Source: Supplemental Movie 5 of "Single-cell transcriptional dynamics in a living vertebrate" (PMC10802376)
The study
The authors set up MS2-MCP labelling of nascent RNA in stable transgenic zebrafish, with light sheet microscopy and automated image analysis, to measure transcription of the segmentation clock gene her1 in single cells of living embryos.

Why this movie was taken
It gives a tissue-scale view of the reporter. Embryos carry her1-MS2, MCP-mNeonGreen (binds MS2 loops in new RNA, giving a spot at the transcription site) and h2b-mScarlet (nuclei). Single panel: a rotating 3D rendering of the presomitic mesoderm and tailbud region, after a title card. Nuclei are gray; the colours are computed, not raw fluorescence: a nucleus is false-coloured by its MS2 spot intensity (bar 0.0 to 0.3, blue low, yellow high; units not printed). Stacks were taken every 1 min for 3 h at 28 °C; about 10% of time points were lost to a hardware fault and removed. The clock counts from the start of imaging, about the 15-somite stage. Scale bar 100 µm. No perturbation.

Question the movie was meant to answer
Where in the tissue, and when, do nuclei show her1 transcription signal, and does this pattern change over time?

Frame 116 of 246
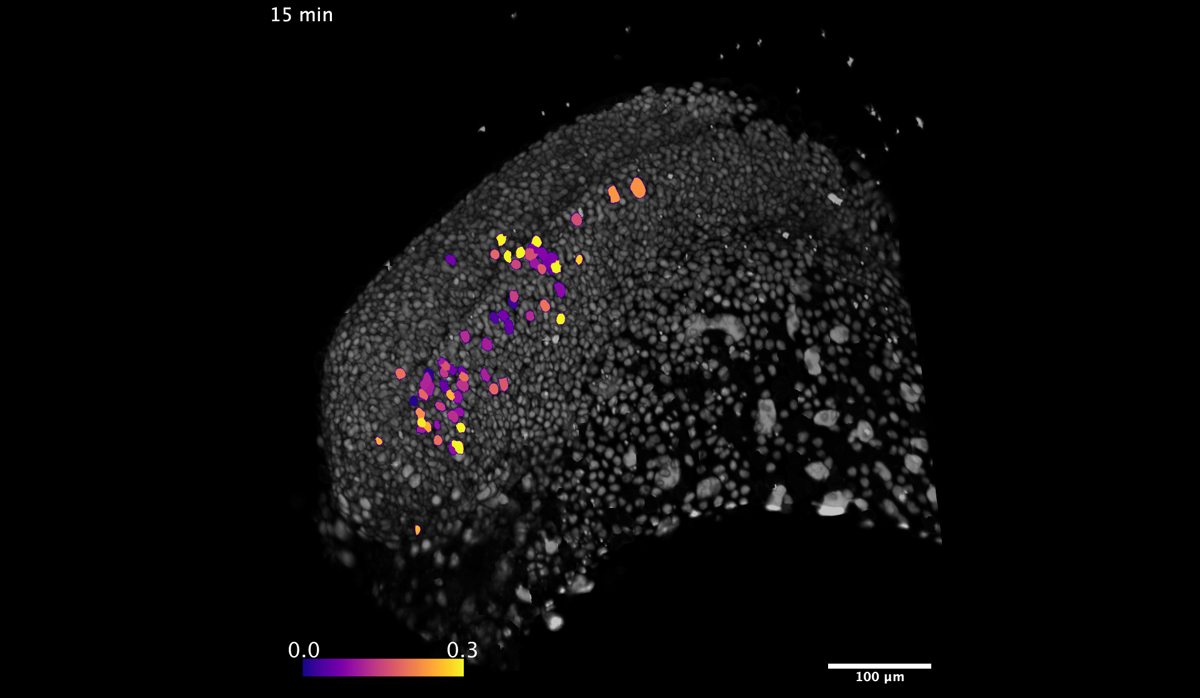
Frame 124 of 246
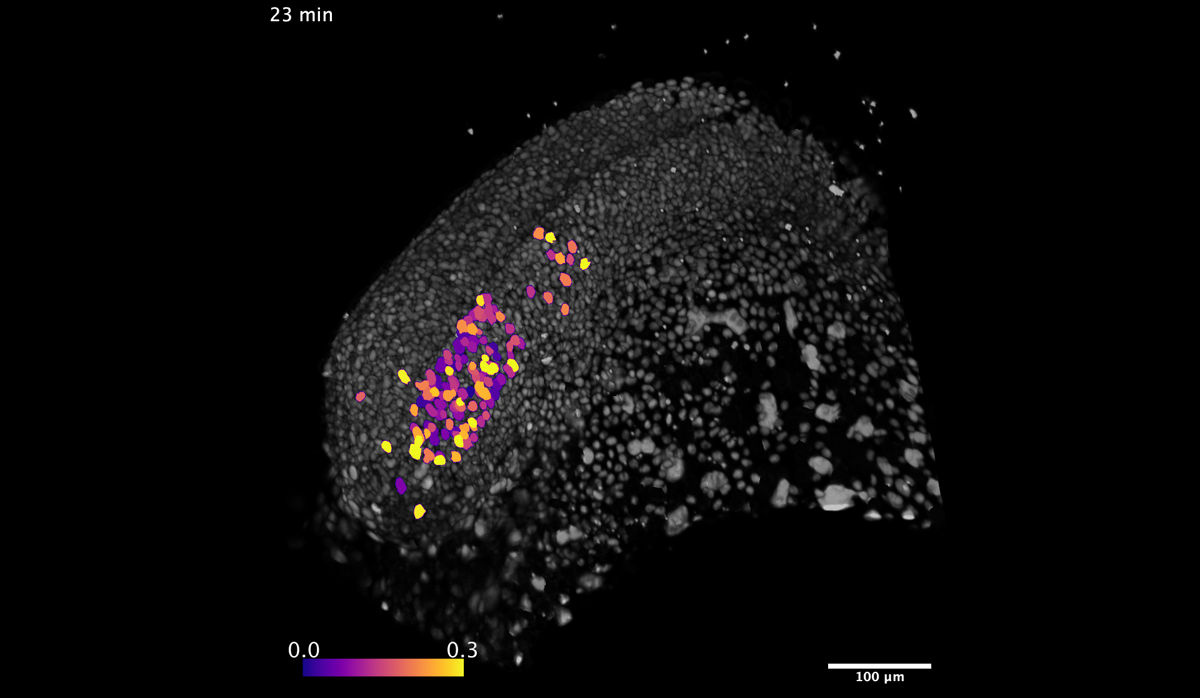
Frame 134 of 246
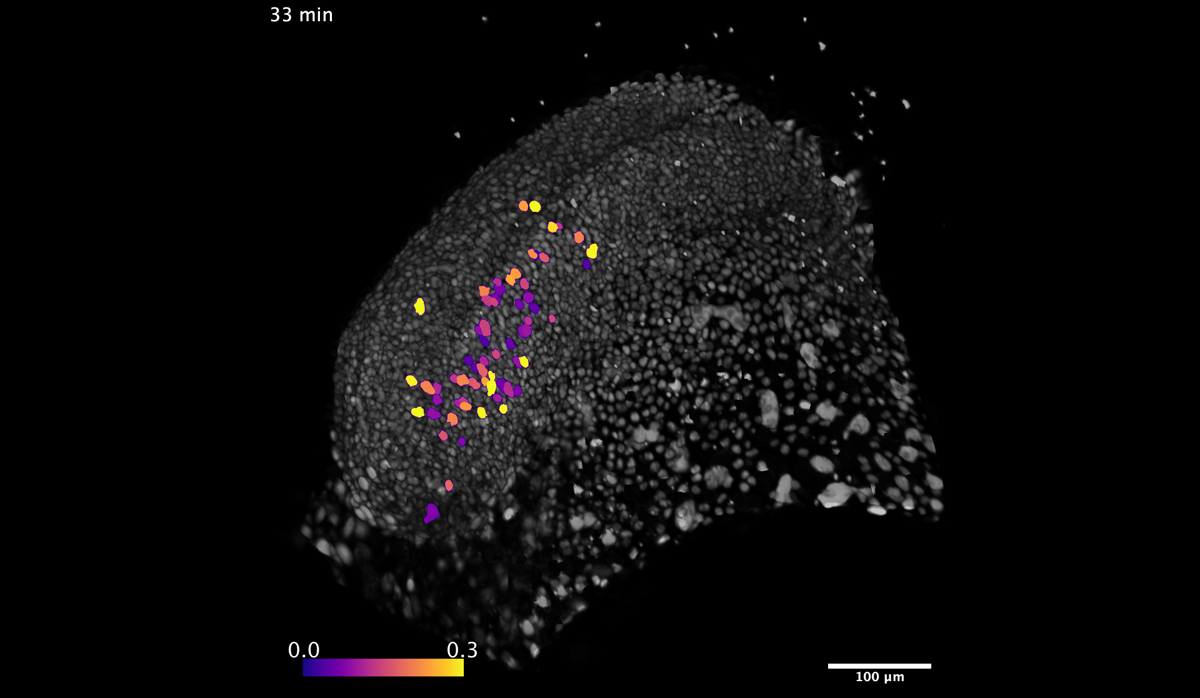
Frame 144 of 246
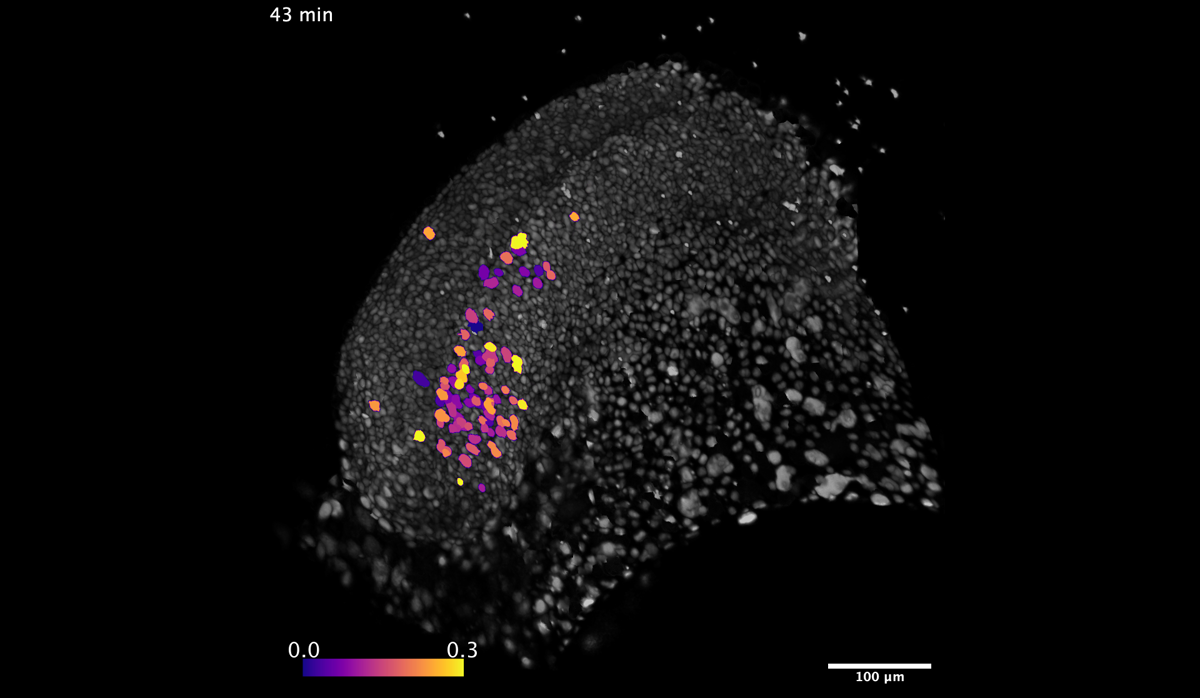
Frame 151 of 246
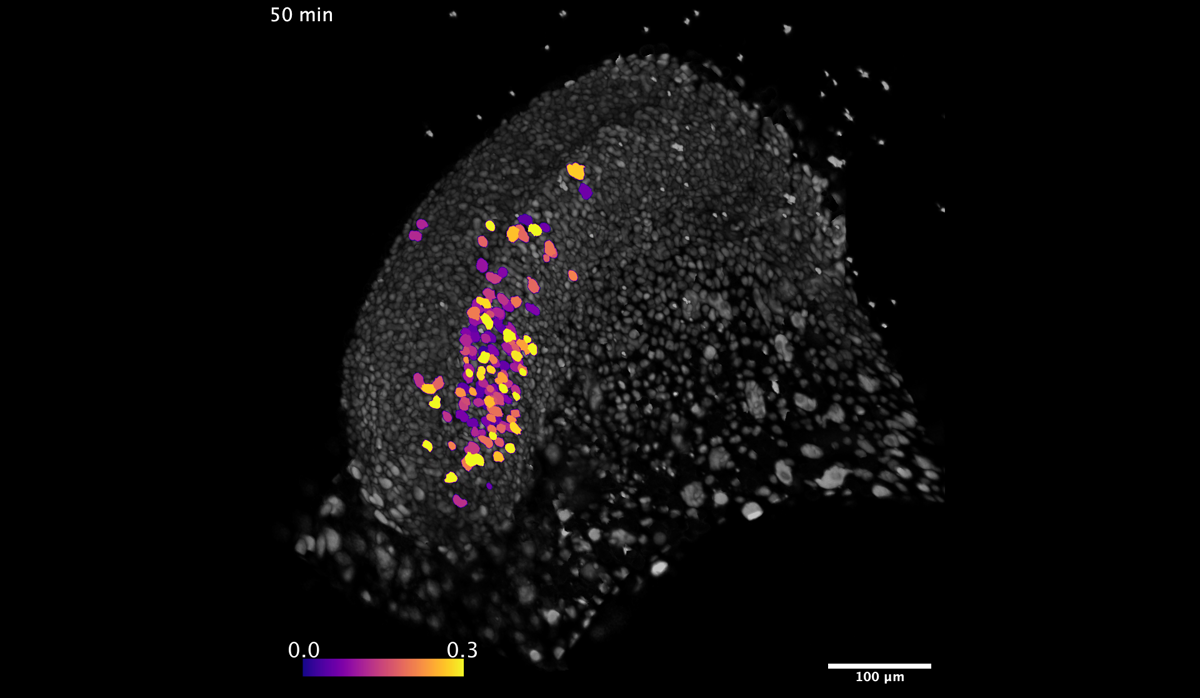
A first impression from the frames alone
Participation in posterior her1 pulses collapses while onset timing holds. Seen in frames: posterior onsets recur near 15, 42, 68, 96 and 123 min on the movie's clock. Active nuclei per pulse fall from about 80-90 in the first two to about 50, 25-30 and finally about eight. Strong spots stay common among the survivors, so the drop looks more like cells missing cycles than every cell dimming. Inference: rhythm and recruitment may be separable, with an oscillator that continues while fewer cells fire detectably in each cycle. Bleaching of MCP-mNeonGreen, growing tissue depth, or failing spot calling could give the same decline.

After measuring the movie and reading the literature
Fewer clock-gene nuclei light up each cycle
In one zebrafish embryo recording the clock gene her1 pulses about every half hour while, after the second pulse, fewer nuclei show a detectable signal each time; why was not tested, and lost spot detection plus a shrinking tissue could explain it without cells leaving the clock.

The cause could not be tested. No MCP background, constitutive control, second embryo or single-nucleus track is available in these renderings, so what follows is an observation in one recording.

The movie colours nuclei of the presomitic mesoderm when a her1 transcription spot is called. Pulses recur, and after the second pulse fewer nuclei light up. Peak coloured area is 10,430, 12,773, 7,443, 4,582 and 2,972 pixels: the second pulse is larger, then three of three later steps fall. In the unrotated rendering of the same data, posterior counts are 43, 42, 26, 18 and 9, so rotation is not the cause. Colour of those remaining is nearly steady: median 0.48 of the bar for three pulses, then about 0.40.

Three corrections are needed. The loss is not confined to the posterior: anterior counts go from 26 to 9. Only four of five posterior onsets are resolvable. And the displayed clock omits time points that the authors removed but restored in analysis; their kymograph puts posterior onsets near 17, 47, 78 and 112 min, about 30-34 min apart rather than 27.

Does the clock continue while cells drop out? The movie cannot say. Spots are called with a threshold set at one time point and a classifier trained on four, at signals about 35% above background. The authors warn of depth scattering and uneven excitation. A hard cut could hide dim spots and leave the visible colours unchanged (inference). The tissue itself loses cells, length and volume at these stages in published embryos. I put this mixture at about 60%.

Several results go against it. The bright tail barely shrinks. The late anterior wave stays bright in Fig. 4C to about 150 min, so loss is not uniform. My nuclear brightness proxy fell and then recovered by 145 min, when almost no spots remained, and its texture was just as low at the start. The reported miss rate is 8%, though not by time. Some published traces have gaps of about 50 min, as skipped cycles would give, but I read these by eye, without a count, from selected traces, many of which do pulse late.

The paper plots the fading in Fig. 4C without discussing it, and Fig. 3 shows only the two full pulses. Fig. 2E and Supplementary Figs 1-4 were not viewed as images. What remains unreported is the split between number and brightness. A limited search found no report of falling recruitment per cycle in normal embryos. True loss of participation with cycle skipping: about one in ten.

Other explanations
(1) Real fall in per-cell participation, including cycle skipping, about 20%. For: points a, b and d above; tailbud fades more than anterior; a few published traces have gaps of about 50 min between bursts (by eye, not counted), against the 25-35 min tissue period. Against: many shown traces do pulse in late cycles; tracking errors occur about once per 500 min; no denominator of nuclei per cycle exists here. (2) Tissue shrinkage alone, about 10%: published direction fits, but the last frames have 1-4 objects while unsegmented tissue is still present; size of the cell loss at these stages was not obtained. (3) Trace end effects, about 5% as main cause: the over-10-spots rule and traces that seem to end on spots could empty the last minutes, but not explain the fall at 70 min; whether the movies use that rule is not stated. (4) Phototoxicity or true down-regulation, about 5%: untested. Rotation of the view is excluded as main cause.

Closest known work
PMC10802376 (opened): same study; Fig. 4C shows the fading stripes; what remains unreported is the split into fewer objects at near-constant colour. PMC7612712 (opened): PSM length, cell number and volume fall from the 16-somite stage; same tissue and stage, no transcription. Abstracts only, not opened: PMC10576776 (clock mutants and stress; oscillation amplitude and segment failure, protein reporter), PMC5989725 (clock RNA counts and variability), PMC4803185 (autonomous single-cell oscillation), PMC9250017 (her1/her7 transcriptional variability). PMC13522979, the journal version, is not in the open collection, so it may discuss this.

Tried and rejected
Connected-component counts merge touching nuclei; watershed counts still merge some. Gray nuclear brightness and texture as a proxy for optical loss: inconsistent in time and the channel is normalised, so rejected. Movie 1 as an independent embryo: too few cells and hand-moved field. Predicted-protein panel of Movie 6: coloured area falls from about 12,700 to 2,866 px, but it is calculated from the same spots, so not independent. Single-nucleus tracking across pulses was not attempted.

